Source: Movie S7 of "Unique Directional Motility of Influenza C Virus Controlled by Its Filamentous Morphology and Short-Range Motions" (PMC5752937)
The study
The authors image single, unlabelled influenza C virus particles on glass coated with bovine mucin, a sialoglycoprotein that acts as a fixed viral receptor, and compare strains and particle shapes. No cells are present.

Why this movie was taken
It shows spherical particles of the strain Taylor/1233/47, for comparison with filamentous and spherical particles of the strain Ann Arbor/1/50. Imaging is surface reflection interference contrast microscopy (100× objective), greyscale and without any dye; virus at or very near the glass appears dark on a noisy grey background. Particles counted as spherical are under 0.3 µm across. Single panel, room temperature (25 to 27°C), in PBS. Images were acquired every 1 s; the movie plays at 100× speed and many frames in the file are duplicates. No clock is printed. Black scale bar, lower right, 1 µm.

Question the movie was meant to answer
What do individual spherical particles do on the receptor-coated surface over time, and if they change position, what are their paths and step sizes like?

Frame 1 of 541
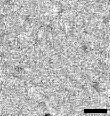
Influenza C virus carries a single kind of surface spike, HEF, that does several jobs: one site binds 9-O-acetylated sialic acid, and a separate esterase site removes the acetyl group and so destroys that receptor. Here the virus faces bovine mucin, whose sialylated sugars are fixed to glass and cannot flow around a bound particle as receptors can in a cell membrane. Each HEF-receptor bond is known to be weak, so a virion holds on through many at once, and bonds that break can re-form nearby. If the esterase strips the receptors underneath, a particle could stay anchored, detach, or shift toward intact ones; the movie tests which of these happens. A sphere under 0.3 µm should have a small, roughly symmetrical contact patch, so nothing in its shape sets a preferred direction.

At this moment most of the mucin surface carries no distinguishable virus. The one convincing candidate is a compact dark body cut off by the lower edge of the field, probably a particle close against the glass. A few fainter smudges, mainly in the right half, are too close to the noise to call virions. One frame cannot show whether anything is bound firmly or moving, and enzyme activity is not directly visible.

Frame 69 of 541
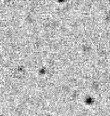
Two virions have now attached to the mucin and, rather than staying where they bound, they wander over it while remaining close to the glass. The first appears left of centre early in the interval. It shifts by only about 0.1 µm at a time, pauses, then ends roughly 0.3 µm away and looks fainter, perhaps because it sits slightly higher. The second arrives later at lower right and moves in steps of about 0.1 to 0.3 µm, turning between them and ending about 0.35 µm from where it was first seen.

The faint smudges keep their places, so they are probably fixed surface features, and stage drift cannot explain this motion. The changing directions suit a sphere whose HEF bonds break and re-form on any side. Esterase stripping of receptors could drive this, but thermal motion on weak bonds alone could look similar.

A pale spot near the upper edge, followed by dark signal there, may be another virion descending, since contrast can reverse with height.

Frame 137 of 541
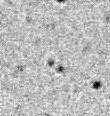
Most attached virions keep moving while staying close to the glass, as expected if HEF bonds break and re-form a few at a time. The lower-right sphere first moves left, then up, then turns right, covering about 1.4 µm in all before it barely moves at the end. It has stopped over one of the faint fixed patches, possibly a spot richer in mucin, though the pause could be chance. The left-centre sphere makes one clear move, nearly stalls, then creeps upward and right, ending a little over one image-width away. Its darkness falls for several images and recovers, perhaps as its height changes.

A virion enters at the upper-right corner, stays dark while working about 0.35 µm inward, and is gone from one image to the next, so release can be abrupt. Another appears between the two spheres and shifts diagonally, reversing its vertical direction. It ends close to the left-centre sphere, but they remain separate, and nothing shows attraction.

At the upper edge the signal turns pale once, then dark again, so this particle may lift and resettle rather than simply descend as I suggested, or slip partly beyond the edge so that mainly its pale fringe shows. Receptor cleavage remains unproven, because weak-bond diffusion could also produce these turning paths.

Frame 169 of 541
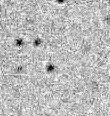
The mucin-bound virions stay mobile, and meeting each other does not lock them together. The central pair closes into one elongated dark body, whose long axis swings while its position shifts little. Two spheres jostling side by side, each re-forming its own HEF bonds, would produce this; their images overlap, so actual contact is unproven. Then, from one image to the next, only one compact virion remains there and another is seen about 1.3 µm up and left. The shared timing makes a long hop, or a brief release and rebinding, by the lost partner likelier than a fresh arrival, although identity is not marked. A further virion appears to its left two images later with no matching loss, so it probably landed from solution.

The lower-right sphere leaves the faint patch where it paused, turns several times and reaches the field edge before disappearing, probably by crossing it. The patch remains behind, so it is no lasting trap. The upper-edge particle holds still as others roam, arguing again against drift. Local differences in bond number or receptor density could explain the contrast; cleavage remains unseen.

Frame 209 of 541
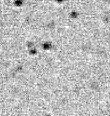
The virions cycle between firm and loose attachment, as expected if the number of HEF bonds holding each one fluctuates. The left-hand sphere pales, then darkens again while stepping toward its right-hand neighbour, which also shifts until the two lie side by side. Their images briefly merge, then the pair stands upright. The upper partner is pale but stays put, probably riding higher or more loosely tethered, since contrast depends on height.

The central sphere behaves differently: it barely moves for most of the interval, pales, darkens almost in place, and is then absent for a single image before a dark virion is seen about 0.8 µm farther up. So close a match in time favours one long hop, or release and immediate rebinding, over an unrelated landing. Influenza A particles on a receptor-coated surface also make sudden moves above 0.2 µm, too fast to follow [PMC5366856].

A sphere touches down at upper right, dims, and darkens again nearby, suggesting hesitant binding. Another appears near the upper-left edge. The upper-edge particle still does not move. Cleaved receptors could loosen a sphere's hold, but so could chance bond breakage.

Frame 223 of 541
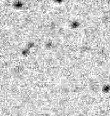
The spheres loosen their hold at different times, and a looser hold does not always lead straight to a step. The lower partner of the side-by-side pair pales, darkens again, then steps about two-thirds of an image-width left, swinging the pair from upright to diagonal while its neighbour hardly moves. This would fit some HEF bonds breaking and new ones forming to one side. The upper-right sphere glides down, stalls while paler, then continues, moving over one width in total. Its path is fairly straight so far, but too short to show a preferred direction.

The dark sphere beside the pair stays put, then fades abruptly and shifts by about a third of a width. The faint spot persists, so it has probably risen on fewer tethers, although release exposing a fixed feature is possible. A virion crosses in at the lower-right edge, perhaps the one that left there, and settles. The upper-left sphere only nudges downward. Contrast mainly tracks height, so neither bond number nor receptor cleavage is measured directly.

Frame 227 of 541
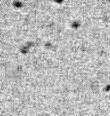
The virions stay bound and shift only slightly. This interval spans just four images, however, and spheres usually move about 0.05 µm in that many, so this looks like ordinary slow crawling, with HEF bonds exchanged a few at a time, and not a shared pause. The upper-right sphere, which had been gliding downward, now stays within a fraction of its width. Its straight run has therefore broken off for the moment, which weakens any idea of a steady preferred direction.

The clearest displacement is at the lower-right edge, where the sphere edges outward by roughly a fifth of its image-width in small increments. The upper-left and upper-edge virions barely shift, so this is unlikely to be drift of the whole field. In the pair, the lower sphere moves only slightly toward its paler neighbour. The dark signal between them fills in somewhat, but at this resolution that does not show contact.

The sphere that faded beside the pair remains faint in the same place. That fits a virion still tethered but riding higher, although a fixed feature left after release would look the same.

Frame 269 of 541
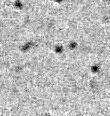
The spheres keep roaming, and one of them relocates far in a single image. The lower-right sphere pales just inside the field edge, and in the very next image it is gone and a dark virion sits about 1.25 µm farther up that side. It probably lost its last HEF bonds together and re-bound at fresh receptors; a matching release and unrelated landing would be a coincidence. It then works downward, turning and paling once.

The faint spot beside the pair darkens again in place, favouring a virion tethered slightly higher over a fixed feature left after release. It edges toward the pair, pales once more, then reappears dark and moves about one image-width away, finally turning back slightly. The upper-right sphere drifts sideways, doubles back and resumes its descent in steps of up to roughly one width. It fades to a weak signal but can be followed while moving little, then darkens again farther down, so it loosened without leaving.

In the pair, the upper partner turns sharply dark for several images and pales again, after which the two close into one elongated body. The upper-left and upper-edge virions barely move, so flow or stage drift is unlikely. Loosening could reflect receptor cleavage or chance unbinding.

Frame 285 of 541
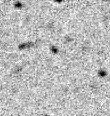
The virions now show two ways of moving, and one needs no visible loosening. The right-hand sphere travels about one image-width down and toward the field edge in small, turning increments, yet stays dark throughout. It probably exchanges a few HEF bonds at a time while remaining close to the mucin, so the paling I stressed earlier is not a prerequisite for a step.

Of the two central spheres, the right one creeps toward its neighbour, pales and darkens almost in place, then disappears and is probably the faint body seen nearly one width farther up. This fits a brief lift on few tethers, though full release and a new arrival are possible. Its neighbour stays put almost throughout, then steps about half a width left.

In the pair, the lower partner also edges left, and the axis becomes flatter and longer. The upper-left and upper-edge virions hold still, so each particle moves independently; receptor cleavage and chance unbinding remain indistinguishable.

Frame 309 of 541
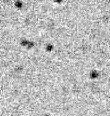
The virions again cycle between a close hold and a loose one, as expected if few HEF bonds remain at times. The faint central virion works back toward its neighbour and darkens beside it, favouring a particle that had risen on a few tethers. It then disappears, probably by release, since no nearby virion accounts for it. Its neighbour holds nearly still, vanishes for one observation and reappears dark about half an image-width to the left. A brief lift is likely, but detachment and a fresh landing would look the same.

The right-hand sphere reverses course, moving away from the field edge. It drifts down, pales almost in place, then darkens about half a width farther in and turns upward, which argues against a persistent direction.

In the pair, the left partner climbs about half a width while the right one stays, tilting the axis the other way. The upper-left and upper-edge virions barely shift, so binding strength varies among particles. Receptor cleavage is still not resolved.

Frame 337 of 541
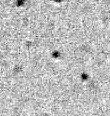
The virions show two outcomes of losing a close hold: one regains it and moves on, another is lost. The central sphere pales over several images almost in place and darkens again at nearly the same spot. It then disappears for a single image and is next seen about 0.3 µm down and right. Re-formed HEF bonds would explain the recovery, and the step itself probably went through a brief lift on few tethers. In the pair, the left partner edges away, pales and disappears, probably by detaching, since no virion appears nearby to account for it. Its neighbour stays in place but fades toward background, so its hold may also be weakening.

The right-hand sphere moves inward, rests, then flickers: it pales almost to background three times and darkens each time at nearly the same place, before moving about a quarter of a micrometre inward while dark. Repeated loss and recovery at one site is what a virion held by few bonds should show, and it suggests that loosening can prepare a step without triggering it at once. The upper-left virion creeps about a third of a width while the upper-edge one holds still. Independent motions still argue against flow, but cannot distinguish receptor cleavage from chance unbinding.

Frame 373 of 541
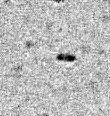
The right-hand virion makes its longest coherent run so far while the central sphere stays anchored, so mobility still differs sharply between neighbours on the same mucin. The right-hand sphere shifts slightly, fades for one image and recovers, then fades again for one image and returns dark about a quarter of a micrometre farther in. It probably lifted on a few HEF tethers and re-bound. From there it stays mostly dark and crawls on in many short moves, typically under 0.1 µm each, travelling about 1 µm net upward and toward the centre. The central sphere hardly moves until the last observation, when it steps about two-thirds of a width toward the newcomer, leaving the two side by side. Their approach looks directed, but chance wandering could produce it, and contact is unresolved.

The upper-left virion nudges sideways, holds still while dark, then abruptly disappears, by release or by crossing the nearby edge; a visible loosening therefore need not precede loss. The faint left-hand spot is what remains of the pair's right-hand member. It sits at a site that was blank before the pair arrived, which favours a weakly held virion over a patch of the surface.

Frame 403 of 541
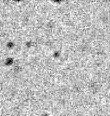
The virions move next to each other without sticking together, then loosen separately, so their earlier approach was not capture. The right partner swings below its neighbour, which stays nearly in place, and a gap opens as it steps back outward. It then pales, darkens briefly and is lost, probably released as its last HEF bonds fail. The remaining sphere edges about a third of an image-width left and starts to pale too, suggesting a weaker hold.

New virions keep binding at the left: one darkens while barely moving, another appears lower down, and a third settles at the upper edge and stays. The last may be the virion lost near there earlier.

The faint left-hand spot turns dark twice, the second time for a single image, and fades again in place. This fits a tethered virion dipping toward the mucin and rising again; a separate visitor landing exactly over it is less likely. Continued landings show that receptors remain at these sites, but not whether HEF cleaves them elsewhere.

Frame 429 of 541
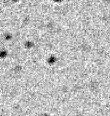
The central virion completes a full loosen, move and re-grip cycle, the outcome that the paling I noted last time left open. It stays pale over two observations while shifting about 0.3 µm down and left, then darkens and hardly moves. Losing some HEF bonds probably let it swing over the mucin until enough intact receptors held it again.

The two left-hand spheres need no such lift. The lower one stays dark as it steps about 0.25 µm upward, pauses, then shifts sideways to the field edge. The upper one wavers within a fraction of its width, then steps almost 0.3 µm away. They come nearer and part again, so proximity still does not hold virions together.

The faint spot darkens again in place while its neighbours remain visible elsewhere, strengthening the case for a tethered virion, though a new arrival over a fixed patch is possible. One upper-edge particle fades while the other stays. Uncoordinated steps still fit either receptor cleavage or chance unbinding.

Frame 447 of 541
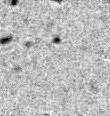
The central virion makes one of the longest displacements so far, just after gripping steadily. It first steps about half an image-width upward, then holds still and dark over several observations, and from one image to the next is found dark about 0.75 µm farther up. Probably its remaining HEF bonds failed almost together and it re-bound at fresh receptors. No paling warns of the hop, and any lift was shorter than the interval between images. An unrelated loss and landing would have to coincide within one image, so a hop by the same virion is likelier.

At the left, the lower sphere drops from view at the field edge, probably crossing it, and reappears dark nearby. It climbs in short steps toward its neighbour, which pales without moving, until the two form one elongated dark body. Proximity has not held virions before, so this need not be attachment.

The faint spot pales, darkens once and pales again in place, consistent with a tethered virion bobbing over the mucin. One upper-edge particle darkens and the other stays, so nothing moves in concert. Receptor cleavage remains unproven.

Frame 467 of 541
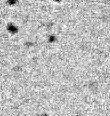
Two virions now travel over the mucin side by side, something no earlier pair did. The left-hand spheres first separate into two distinct bodies, showing that the elongated shape was indeed a pair. They close up again and move together about 0.5 µm upward and inward, then their shared axis swings from nearly horizontal to diagonal. They are dark for most of the run, but the outer one pales almost to background early on and the pair pales briefly again before the axis turns, so each probably loses and regains HEF bonds on the way. Moving together while turning could mean the virions stick to each other, perhaps through HEF binding sugars on the neighbour or mucin between them. Two independent walkers overlapping by chance remain possible, and contact is unresolved.

The central virion holds its place, vanishes for one image and returns dark about 0.2 µm to the left, consistent with a lost then regained hold. The faint spot darkens once and pales again. One upper-edge particle edges sideways while the other remains, so the pair's run is not flow or drift. Whether cleaved receptors behind the pair bias its path cannot be seen.

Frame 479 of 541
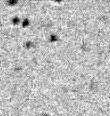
The travelling pair comes apart, so its shared run did not reflect lasting attachment between virions, and the sticking I suggested now looks at most transient. The shared axis first turns nearly upright, then only one compact virion with a faint trace below it is visible. In the very next image a second dark sphere sits about 0.55 µm away. The lower partner probably lost most of its HEF bonds, lifted and re-bound at fresh receptors; an unrelated landing at that moment is less likely.

The newly placed sphere pales briefly while edging back, then darkens. Its neighbour pales one image later, then steps just over half a width toward it as it darkens again, so they nearly touch before the right one moves away. Each therefore loosens in turn, and here the step comes right after the loosening. Approach and parting within a few observations fit independent walkers.

The central virion hardly moves, the faint spot darkens slightly in place, and the upper-edge particles hold still, so flow is not pulling the pair apart. Receptor cleavage remains unresolved.

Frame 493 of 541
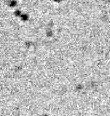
The two left-hand virions travel the same way again and end nearly touching, but they do so unevenly, so no rigid link joins them. They hold nearly still at first. The left one then pales while stepping about half an image-width upward and darkens again, probably losing and regaining some HEF bonds. Its neighbour stays dark throughout and follows in short steps, climbing just under one width in all. Transient sticking between virions remains possible, but overlapping independent walks could give the same result.

The central virion creeps up and left, stays dark for several observations and ends markedly paler, so its hold is probably loosening again; release cannot be judged yet. The faint left-hand spot also pales in place.

A virion appears faintly beside the fixed patch at lower right, then darkens almost without moving, as expected if more HEF bonds bring it down after landing. One upper-edge virion edges inward while the other stays, so flow does not explain the pair's climb. Receptor cleavage is still unseen.

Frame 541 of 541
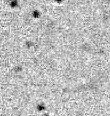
Release is frequent at the end, showing that the virions' hold is reversible. The central sphere recovers from its last paling, dark again almost in place, so it had loosened without leaving. It pales slightly, moves about 0.3 µm and stays dark, then pales once and disappears. The sphere beside the lower-right patch, pale throughout, edges toward it and is lost, leaving the patch.

The left-hand pair parts: the lower partner pales over a few images and disappears, while the other keeps walking inward. A dark virion later appears close to the lost partner's place, either the same one re-bound or a fresh landing. The walker meanwhile pales, shifts about 0.3 µm farther inward while pale, and darkens again almost in place, a loosen, move and re-grip cycle. The virion at the partner's place is later lost; the walker stays. A dark sphere near the lower edge has probably just landed, so intact receptors remain.

Across the movie, spheres wander in short, turning steps with pauses and rare longer hops, without a shared direction. HEF bond turnover would explain this; whether receptor cleavage drives it would need esterase inhibition to test.

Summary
Influenza C virions hold mucin through many weak HEF bonds to 9-O-acetylated sialic acids. As bonds break and re-form, a sphere can pause, crawl, loosen, hop or leave. Frame 1 shows almost no virus. By frame 69 two spheres had landed and were wandering; by 169 others had joined. Virions alternated between dark, probably close, states and pale, probably higher or looser ones. Some stepped after paling or vanishing for an image (337, 429), while others moved without visible lifting (285). A left-hand pair travelled together by 467 and had separated by 479. By 541 several spheres had been lost, yet a new one had landed near the lower edge, so usable receptors remained there. One upper-edge virion scarcely moved in the later movie and a fixed patch shifted only about 0.1 µm overall, which argues against flow or stage drift. HEF's esterase is known to destroy receptors [PMC4707155], but its activity was never visible. No two successive frames are the same image; if each is one 1 s exposure, the movie covers about nine minutes, but no clock confirms this.

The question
The movie answers much of it. Spherical particles change position while bound: they wander in turning paths broken by pauses, without a shared direction (69, 137, 285). Between successive images most move very little: the median step is about 0.02 µm, 95% are at or below about 0.1 µm, and under 1% exceed 0.2 µm. Five times a virion vanished and one appeared 0.5–1.3 µm away within two images (before 169, 209, 269, 447 and 479). Chance would give about 0.2 such matches, so most are probably hops or immediate rebinding by the same virion. Straighter runs occur (223, 373) but end or turn. Direction is weakly remembered: displacements over successive 8–16-image windows correlate at about 0.2–0.3, above what memoryless walks with the same steps give, so the paths may not be perfectly random. Others stay nearly still or are lost. This movie alone compares neither strains nor shapes, and cannot separate receptor cleavage from chance unbinding.

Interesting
1. Virions pale and darken almost in place, sometimes before stepping (337, 429, 479). Paling or brief absence came with about 40% of the 15 larger steps, against 18% of moments overall, a suggestive but small sample. This could be tethered lifting as HEF bonds are lost and regained. Faster imaging with height-calibrated interference and labelled virus would test it.

2. Mobility differs between neighbours. The upper-edge virion stays put while others roam. A faint left-hand spot occupies a site that was blank until a wandering pair reached it shortly before 209, then stays pale there to 541, darkening now and then. It is probably a tethered virion rather than a surface patch, although residue is possible. Different HEF numbers or local receptor density could explain such pinning. Mapping receptors, varying mucin density and inhibiting esterase would help.

3. The weak directional memory would fit receptor cleavage making return less likely, since influenza A particles without enzyme activity commonly only diffuse [PMC10214370]. Confidence is low, because few virions contribute and close pairs blur identity. The pair that travels together (467) and parts (479) could reflect brief sticking, but chance is as likely. Esterase inhibition and two-colour virions would test both.

